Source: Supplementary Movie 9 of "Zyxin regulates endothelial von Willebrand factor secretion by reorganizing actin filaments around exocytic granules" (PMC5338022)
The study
The authors use cultured human umbilical vein endothelial cells (HUVECs) and mice to test whether the focal adhesion protein zyxin has a role in the exocytosis of Weibel-Palade bodies, the granules that store von Willebrand factor, and how cortical actin behaves meanwhile.

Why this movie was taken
To view zyxin and actin together in a living cell at one individual exocytosis event. The HUVEC expresses GFP-Lifeact (binds actin filaments) and Halo-zyxin (labelled with JF549 dye); the granule itself is not labelled. The text indicates forskolin stimulation (raises cAMP), with imaging from 5 min after it was added. High-NA TIRF-SIM shows the region near the plasma membrane at about 84 nm resolution. Panels: left, Lifeact in grey; middle, zyxin in grey; right, merge (Lifeact green, zyxin magenta). The printed clock runs 00:00 to 00:37, apparently min:s, over 38 frames; the caption instead says 12 frames at 3 s intervals, so the frame interval is unsure. Scale bar 0.5 µm.

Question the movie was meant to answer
How are zyxin and actin filaments distributed, relative to each other and over time, at a site of exocytosis?

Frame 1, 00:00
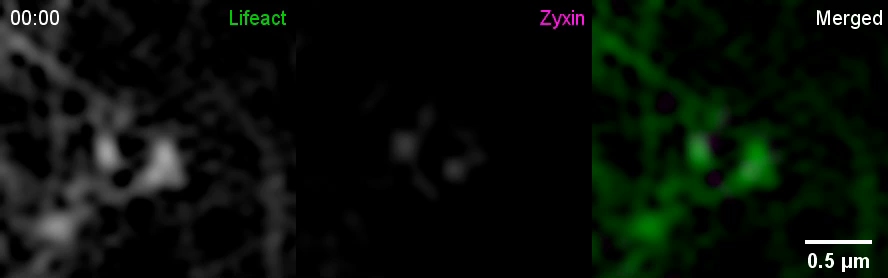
This is a patch of endothelial cortex about 2 µm across, where a Weibel-Palade body is expected to release von Willebrand factor. These granules are usually elongated, and cortical actin can both hold them back before fusion and, in other work, assemble around fused granules, where myosin II is implicated in expelling the cargo (PMC12222149). Forskolin raises cAMP, which triggers secretion through PKA and Epac, and it is a strong recruiter of such actin rings (PMC6166140). Zyxin, best known from focal adhesions and strained stress fibres, binds α-actinin and recruits Ena/VASP proteins, so it could promote filament assembly or crosslinking at a granule. The movie asks whether it accompanies actin there, and in what arrangement.

At the start, the cortex is a loose mesh of thin filaments with dark pores, but Lifeact already marks two dense actin patches about 0.4 µm apart, with actin-poor gaps between them and a third patch nearby. Zyxin is sparse: its faint puncta lie close to the two facing patches, with short curved segments reaching into the actin-poor gaps. Local actin has therefore begun to gather, with little zyxin and no closed ring. The granule is unlabelled, so I can't tell whether it has fused; the gaps could be part of its outline or ordinary mesh pores.

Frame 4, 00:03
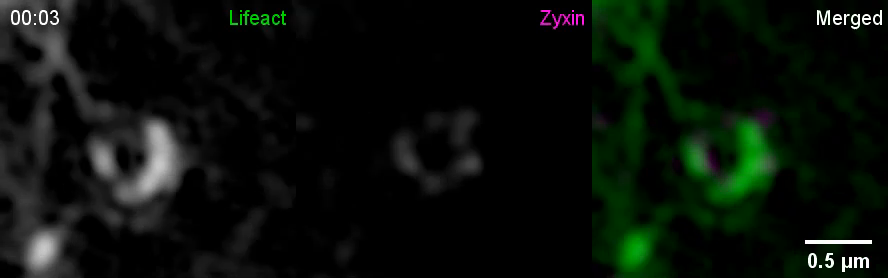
The cortex is building an actin coat around one site, probably a Weibel-Palade body that has fused or is about to. Lifeact first extends from one dense patch along the lower side of the gap, then thickens into a horseshoe about 0.65 µm across, with a weaker bar on the side facing the filament bundle and the upper side still nearly empty. Growth from an existing patch suggests local polymerisation, though sliding or bundling of nearby filaments could look similar.

Zyxin sits in separate puncta that trace a broken ring within one clock step, before dense actin spans as much of the circumference; some lie across the upper opening. Some puncta overlap actin and others lie at its edges, as expected if zyxin organises or crosslinks filaments at discrete points. The third actin patch condenses and brightens with almost no zyxin, so zyxin isn't simply following dense actin. The curved zyxin segments seen at the start now look like an early outline of this ring, making random mesh pores less likely. Release itself remains unseen.

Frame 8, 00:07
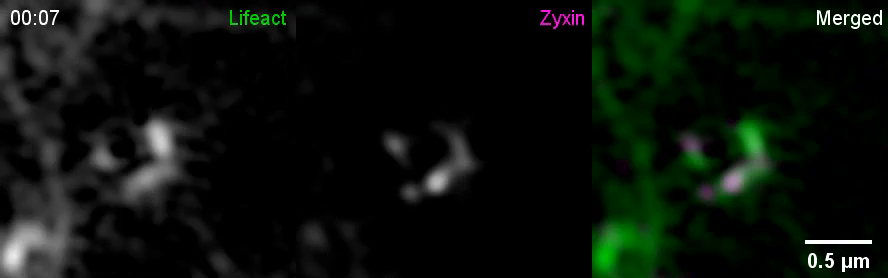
The actin coat is being remodelled rather than closing into a ring, and zyxin is building up on part of it. The Lifeact horseshoe holds its long arm until about 00:06, then separates into two weaker segments by 00:07, with the patch across the gap also dimmer. Zyxin dips at 00:04, then strengthens step by step along the lower arm. By 00:07 it also lines the outer edge of the arm facing away from the filament bundle, with a punctum just beyond the lower actin end.

Zyxin therefore rises while local actin falls, and here it enriches on filaments that were already dense, so its early outline was not the whole recruitment. In other work zyxin's LIM domains bind actin filaments under tension (PMC11118565), so tension on the coat, perhaps from myosin II, could recruit it; α-actinin binding is an alternative. The gap stays about 0.2 µm wide, so I see no squeezing yet.

The neighbouring actin patch, which had almost no zyxin at 00:03, gains a punctum at 00:05 nearly as bright as the coat's strongest zyxin focus then, and keeps fainter zyxin as it spreads into a hook. Zyxin is thus not exclusive to the coat; this may be a second site.

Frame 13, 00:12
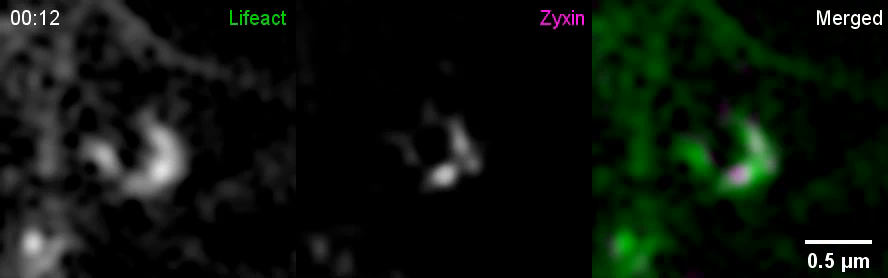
The actin coat is thickening again on one side while zyxin gathers into a few lasting foci along it. Coat Lifeact is lowest at 00:07–00:08, although the two weakened segments have already rejoined by 00:08; it then concentrates at the bend by 00:10–00:11 and forms a broad crescent by 00:12. Zyxin stays high as actin recovers, so the opposite trends seen up to 00:08 were a phase and not a fixed relationship. Polymerisation and bundling could both thicken the arm.

Zyxin loses its punctum on the bundle-facing side after 00:07 and becomes a thin, beaded line along the crescent, with its strongest focus on the lower arm from 00:10. It occupies only parts of the dense actin, which fits discrete anchoring or crosslinking points, possibly under tension. The bundle-facing actin patch fades, then regains strength at 00:12 with only faint zyxin. The coat stays open and its gap doesn't steadily narrow, so there is still no visible squeezing.

The neighbouring actin hook collapses to a compact spot and begins to dim. It carries zyxin throughout, at about half the coat's level at 00:09–00:10, so its actin is similarly dense but less rich in zyxin.

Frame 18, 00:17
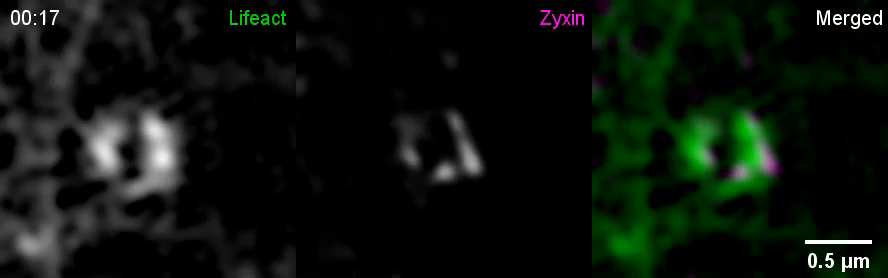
The cell is now building actin on both sides of the site, so the coat becomes two facing, nearly parallel bars joined along the lower side. The bundle-facing Lifeact patch strengthens at 00:13 and lengthens by 00:16, while the opposite crescent straightens. Total coat actin rises by about two fifths from 00:12 to 00:17, yet the bars stay about 0.43 µm apart and the gap about 0.2 µm wide, so filaments are being added or bundled in place with no measurable contraction.

Zyxin reorganises within these few steps: three strong foci at 00:14 give way to a broken, angular outline at 00:15, then a straight line along the outer edge of the arm by 00:16, with a separate lower focus. Straighter actin bearing linear zyxin would fit filaments aligning under tension, though tension isn't measured. Zyxin also lines the inner edge of the bundle-facing actin; both offsets point the same way and are smaller than the resolution limit, so a fixed channel misalignment could account for part of them.

The neighbouring actin spot disperses, and a strand transiently links its region to the coat, perhaps anchoring it to the surrounding cortex.

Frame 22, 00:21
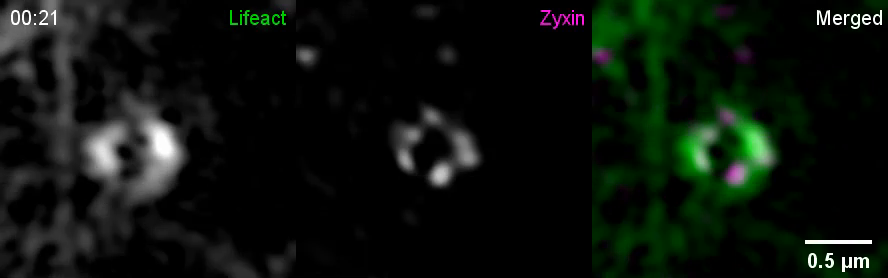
The coat is rounding up into a nearly closed actin ring, and zyxin now surrounds the site as a beaded ring. Lifeact's two facing bars bow outward: the bundle-facing bar condenses to a spot by 00:19, then spreads into an arc by 00:21, while the opposite arm brightens most at 00:19–00:20. Continued filament assembly or bundling would explain this.

Zyxin's straight line breaks up by 00:18, so any aligned, tensed state there was brief. By 00:19 zyxin forms an angular outline that includes a strong focus on the bundle-facing actin and a faint arc across the upper opening. By 00:21 several foci circle the actin-poor centre, the strongest on the lower side. Some foci sit where actin is weaker, between the two arcs, so zyxin may help link the coat's segments, probably through α-actinin. Foci that shift from step to step suggest rapid exchange.

The strand from the coat to nearby cortex fades by 00:21, so it wasn't a lasting anchor. The centre stays open without steady narrowing, leaving squeezing unproven.

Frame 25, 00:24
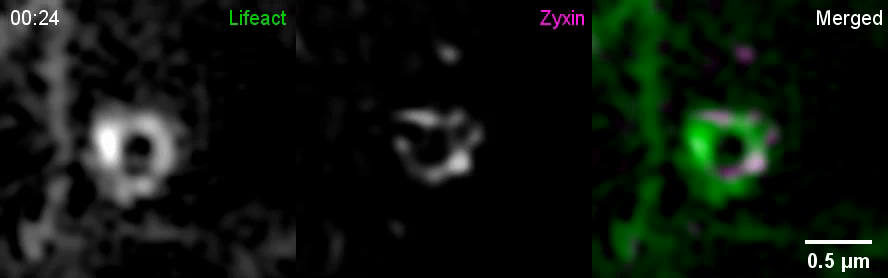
The cell has now closed the actin coat into a continuous ring around the presumed fused granule. Lifeact joins the two arcs along the lower side by 00:22 and bridges the upper gap by 00:23–00:24, leaving a round, actin-poor centre about 0.2 µm wide. The densest actin also moves from the outer arm to the side facing the filament bundle, so assembly and loss probably continue at different points around the coat.

Zyxin brightens sharply at 00:22 in three segments: lower, bundle-facing and across the upper gap, where Lifeact is still weak. It had been collecting in that gap since about 00:19 and still lies across it at 00:24, when actin fills it, so zyxin precedes dense actin there by several steps. That would fit zyxin linking the arcs, as it bridges broken filament ends in purified systems (PMC11118565), or recruiting Ena/VASP to promote assembly, though order alone can't show cause. On the bundle-facing side, strong zyxin at 00:22 thins just as actin becomes densest at 00:24, so the amounts of the two proteins remain uncoupled.

The ring's outer width hardly changes, so closure and rounding aren't yet evidence of contraction or expulsion.

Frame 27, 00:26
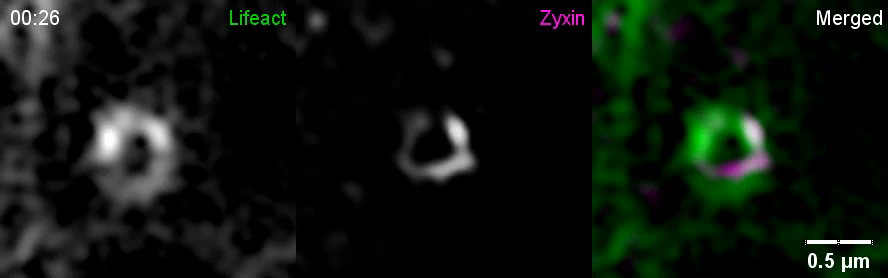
The actin coat stays closed at its densest, but becomes uneven again, while zyxin reassembles into a partial ring along it. Lifeact is fairly continuous around the site at 00:25. By 00:26 the lower side has weakened somewhat, and dense actin occupies the bundle-facing side and again the upper part of the opposite side, so filament turnover or redistribution continues after closure.

Zyxin falls to a low point at 00:25, leaving most of the upper bridge and the bundle-facing side while actin persists on both, which suggests that much zyxin isn't needed to hold those links once they are made. It gathers instead on the upper side away from the bundle at 00:25, then overlaps the strengthening actin patch there at 00:26, again slightly ahead of it. Along the lower side it forms a strong band inside the weakening actin, which could mark strained or crosslinked filaments nearest the presumed granule membrane. That reading is weak: zyxin is displaced upward and away from the bundle relative to actin on most sides, as a small fixed misalignment would also produce.

The ring's outer width is nearly unchanged, so contraction remains unproven.

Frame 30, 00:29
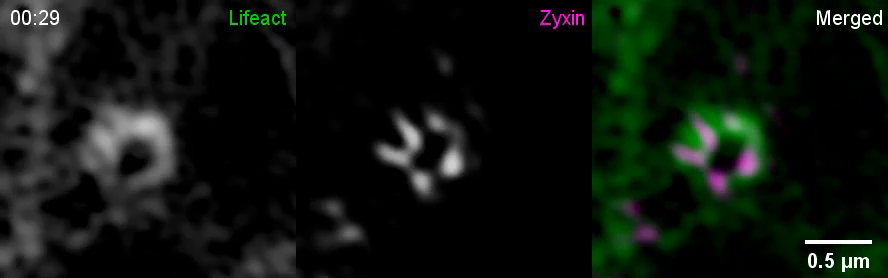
The cell keeps the coat in place while redistributing its filaments, and zyxin changes from a continuous band to separate foci and short radial spokes. Lifeact's dense bundle-facing side persists at 00:27, then dims and loosens by 00:28 as the lower side partly opens. By 00:29 actin is strongest along the upper side, with only a thin, weak lower rim, so the ring is not yet evenly closed again. Coat actin has fallen by about a quarter since 00:26.

Zyxin returns to the bundle-facing actin at 00:27, after nearly disappearing there at 00:24–00:25 when that actin was densest. It therefore comes and goes on filaments that remain, as a protein that binds and exchanges would, and doesn't simply announce new actin. It retreats to two strong lower foci and a short upper arc at 00:28, and by 00:29 foci surround the centre while two spokes point outward through the bundle-facing coat. These may mark radial filaments tying the coat to the cortex, where thin strands appeared at 00:27–00:28, though such brief shapes near the resolution limit could be reconstruction effects.

The centre doesn't narrow, so squeezing remains unproven.

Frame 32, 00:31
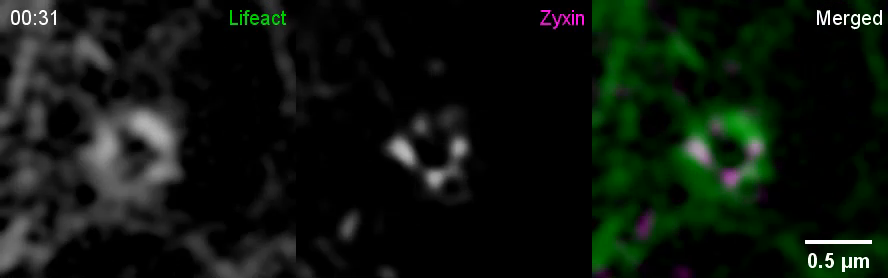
The actin coat stays around the site while its filaments shift again, and zyxin passes through a near-continuous inner arc before returning to separate foci. Lifeact forms a broad, closed ring at 00:30, so the lower opening of the last two steps was reversible. By 00:31 it is concentrated in two unequal segments, the brighter on the upper side away from the bundle and the other facing it, with weaker actin between them.

At 00:30 zyxin lines the upper half of the actin-poor centre, and only one of the two spokes remains, as a short spur. By 00:31 the spur has given way to an oblique focus on the bundle-facing actin, so the spokes were not lasting ties to the cortex. Zyxin fades from the upper arc by more than half while the brighter actin segment beside it hardly changes, yet it stays at the lower focus and the one facing away from the bundle. Zyxin loss therefore doesn't require filament loss. Its position along the inner margin fits crosslinking or strained filaments near the presumed granule membrane, within the limits of channel alignment.

Lifeact haze makes the centre look less clear at 00:31, but the zyxin outline doesn't tighten, so contraction remains unproven.

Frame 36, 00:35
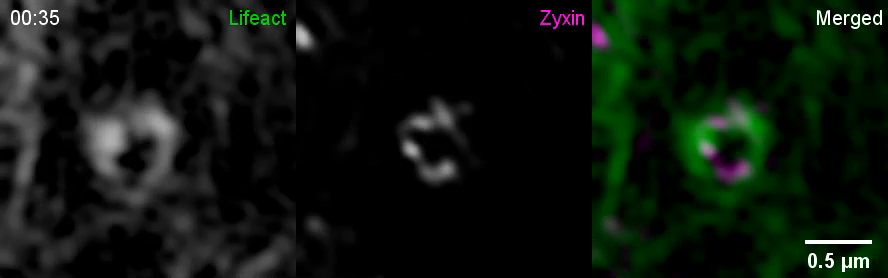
The cell maintains the outline of the actin coat at nearly constant width, but begins to lose its lower side while zyxin keeps regrouping within it. Lifeact marks two dense facing arcs at 00:32 and a fairly even, closed ring at 00:33. The lower side then loses about a third of its signal at 00:34 and is still weak at 00:35, when actin is thickest on the upper bundle-facing side. Local loss is now outlasting the quick refilling seen at 00:30, so disassembly is ahead of assembly there.

Zyxin forms a continuous arc at 00:32 on the dense actin facing away from the bundle, so its loss there at 00:31 was momentary. It breaks into three foci at 00:33, then more at 00:34, including lower ones where actin is weak. By 00:35 short zyxin segments outline much of the centre, mostly inside the actin. The offset is a few hundredths of a micrometre, below the resolution limit, but such a nested arrangement would fit zyxin crosslinking filaments near the presumed granule membrane. The actin outline doesn't tighten, so squeezing remains unproven.

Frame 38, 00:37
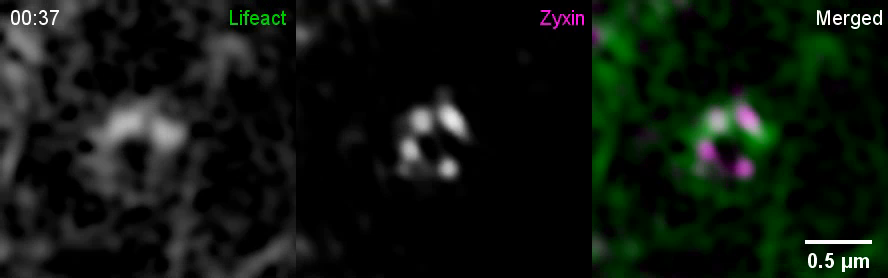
The actin coat is now being lost along its lower side as the movie ends, while zyxin condenses into bright, separate foci around the centre. Lifeact thins further there at 00:36, and by 00:37 the dense actin is an arch of two patches over the top, with only diffuse signal below. Earlier openings were refilled, but this one has lasted since 00:34, and coat actin is nearly 30% below its level at 00:24–00:26 while the surrounding cortex has not dimmed. Net disassembly is therefore more likely than bleaching, though the end isn't reached.

Zyxin strengthens at 00:36, then resolves into four main foci by 00:37, close to its highest total. The two upper foci now overlap dense actin, so the inner nesting at 00:35 was not a fixed layout. The lower foci remain where actin is weak, as if zyxin stays bound to a few crosslinked or strained filaments while others are lost.

Overall, zyxin repeatedly forms a discontinuous ring within or on a remodelling actin coat, without a consistent order. That fits a role in organising the coat, but neither force nor von Willebrand factor release is shown.

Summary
In endothelial cells, cortical actin can restrain Weibel-Palade bodies, and in other work it assembles around fused ones, where myosin II is implicated in expelling von Willebrand factor (PMC12222149). Here the cell builds, remodels and begins to lose an actin coat about 0.65 µm wide around one presumed fusion site. At 00:00 there are only dense actin patches with faint zyxin puncta beside them. Actin forms an open horseshoe by 00:03, weakens at 00:07–00:08 and becomes a thick crescent by 00:12, with zyxin in a few foci along it. Two facing bars (00:16) bow into arcs (00:21) and close into a ring by 00:24. Coat actin roughly doubles from 00:08 to 00:20, stays high until 00:26, then falls by nearly 30% as the ring opens at 00:28, recloses at 00:30 and opens below from 00:34. Zyxin rises about fivefold by 00:20 and, despite brief dips, doesn't fall with the actin. By 00:37 actin is a weaker arch, while four strong zyxin foci remain. The actin-poor centre stays about 0.2 µm wide throughout, so no contraction is seen. Zyxin probably crosslinks or reinforces filaments, but neither its function nor release is shown.

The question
The movie answers the question partly. It shows the distribution clearly: actin forms a broad coat that progresses from patches (00:00) to a crescent (00:12), a ring (00:24) and an arch (00:37). Zyxin forms a thinner, discontinuous ring of foci and short arcs around the same centre, on the actin or along its edge, with some foci where actin is weak. Late on it lies slightly inside the actin, but by less than the resolution, and a small channel offset contributes. Their order isn't consistent: zyxin precedes actin in the early outline and collects across the upper gap from 00:19 before actin closes it (00:23–00:24), but on the bundle-facing side it is strong at 00:19–00:23, nearly absent when actin is densest (00:24–00:25), and back at 00:27. With the granule and cargo unlabelled, the pattern can't be timed against fusion or release; if frames are 3 s apart, as the clocks of the study's companion movies indicate for those, all durations triple. One event also can't establish cause. In the study's companion movie of one zyxin-depleted cell, a rounded granule gains no clear actin coat, which fits a role in coat assembly.

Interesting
Zyxin and actin amounts are uncoupled. Zyxin is weak on the brightest actin at 00:24–00:25, yet its foci persist where actin has thinned at 00:37. Zyxin may mark strained or crosslinked filaments; in purified systems it binds tensed filaments and bridges broken ends (PMC11118565). I am confident of the pattern, less of the cause. Myosin II inhibition, LIM-domain mutants and α-actinin co-imaging would test this.

Zyxin is enriched at the site but not exclusive to it. The neighbouring, similarly dense actin patch has almost none at 00:03, then carries about half the coat's zyxin at 00:09–00:10 before dispersing. A granule-linked signal, perhaps PKA-dependent, could favour the coat, or the patch could be a second site. Confidence is low, from one patch. A granule label, a fusion reporter and PKA inhibition across many sites would test it.

Zyxin forms two radial spokes at 00:29, lost by 00:31. They could briefly tie the coat to surrounding cortex. Confidence is low, because reconstruction artefacts are possible. Faster imaging, single-molecule localisation and laser cutting of the nearby cortex could test this.

